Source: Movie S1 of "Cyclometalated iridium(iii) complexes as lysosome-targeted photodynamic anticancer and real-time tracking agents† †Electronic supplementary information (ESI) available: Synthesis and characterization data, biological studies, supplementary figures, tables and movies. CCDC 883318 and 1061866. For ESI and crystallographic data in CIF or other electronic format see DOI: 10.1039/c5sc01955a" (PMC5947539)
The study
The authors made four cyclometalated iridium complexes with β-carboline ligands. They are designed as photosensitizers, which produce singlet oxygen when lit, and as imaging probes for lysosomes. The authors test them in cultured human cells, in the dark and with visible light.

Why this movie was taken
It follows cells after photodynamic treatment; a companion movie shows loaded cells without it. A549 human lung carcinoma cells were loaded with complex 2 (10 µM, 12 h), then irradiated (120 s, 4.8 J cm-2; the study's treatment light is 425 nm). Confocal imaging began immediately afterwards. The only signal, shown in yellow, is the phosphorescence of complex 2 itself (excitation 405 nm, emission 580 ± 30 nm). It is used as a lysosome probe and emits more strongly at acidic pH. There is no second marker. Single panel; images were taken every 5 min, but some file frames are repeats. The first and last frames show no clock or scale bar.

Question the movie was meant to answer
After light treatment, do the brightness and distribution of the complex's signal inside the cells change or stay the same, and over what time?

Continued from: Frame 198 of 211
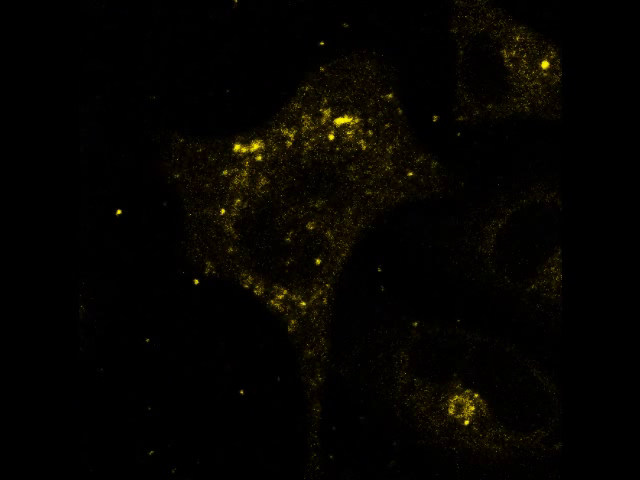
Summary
A549 cells hold complex 2 in acidic lysosomes, probably by proton trapping. Light makes the complex generate short-range singlet oxygen, so the membranes around it should be damaged first. Just after irradiation, the central cell showed many crisp lysosomes and a nearly dark cytosol. At about 5 min some small puncta had moved and a few had dimmed. The largest step came between 5 and 10 min, when a haze appeared in the cytosol of every cell at once. In the central cell it strengthened until about 25 min and then roughly levelled off, while bright puncta kept fading, from about 110 at the start to under 50 at 30 min and about 20 at 60 min. This fits progressive lysosomal leakage with loss of acidity; the haze may level off because released complex is diluted, dims at neutral pH, bleaches or leaves the cell. Part of the last fading may be a focus shift. Neighbouring cells gained haze but kept some bright lysosomes. No cell visibly blebbed or collapsed. Times assume each new image is one 5-min step.

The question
Both brightness and distribution change. In the central cell, the signal shifts from bright puncta (frame 1) to puncta plus cytosolic haze at about 10 min (frame 31). The haze is denser and the puncta weaker by about 25 min (frame 81), and few bright puncta remain by about 45–60 min (frames 147, 198). Redistribution is incomplete. Complex does not concentrate in nuclei: the neighbours' stay far dimmer than their cytosol, and the central cell's probable nucleus stays dimmer than its outer cytoplasm.

The companion movie of loaded, unirradiated cells supports light as the cause. Over about 55 min of the same imaging, the cell there shows no visible rise in haze and keeps about 60% of its bright puncta, against about 15% here at the same time. The imaging exposure alone is therefore unlikely to explain the change, although it is one control cell and its dimmest signal may be cut off. In other cells loaded with photosensitizing iridium complexes, a lysosomal dye likewise turned diffuse within 15 min of light exposure, but stayed punctate without the complex (PMC10788912).

The mechanism is less certain. The neighbours' total signal rises sharply with the first haze, which release into neutral cytosol would not predict. Relief of self-quenching in packed lysosomes, or a change in focus or detection, could account for it. Brightness alone cannot separate escape of complex from loss of acidity.

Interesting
Lysosomes failed unevenly. In the central cell, the narrow extension lost nearly all its puncta and kept only haze, while several perinuclear lysosomes stayed bright for 45 min or more. Peripheral lysosomes may be more fragile, carry less complex or have moved inward. The pattern is fairly clear, its cause unknown. Tracking single lysosomes in z-stacks, with starting load and pH measured, would test this.

The upper neighbour gained cytosolic haze yet kept one compact bright body to the end. It dimmed and blurred at about 15 min and recovered by 25 min, probably by moving through focus. It could be a resistant lysosome or an aggregate of complex that needs no acidity. I am confident that it persists, but not what it is. LAMP1 labelling and bafilomycin, which blocks acidification, would distinguish these.

The lower neighbour's scattered puncta gave way to a compact cluster beside its nucleus, about a third narrower by 35 min than at 10–15 min, and from about 40–45 min it formed a ring around a dim centre. Lysosomes may be drawn to the microtubule-organizing centre, as in other cells under oxidative stress (PMC9670204), or outlying ones may simply have faded; a swollen vacuole's rim could also look like a ring. Confidence is good for the shape, low for the cause. Imaging LAMP1 with a centrosome marker, and galectin-3 for ruptured lysosomes, would help.

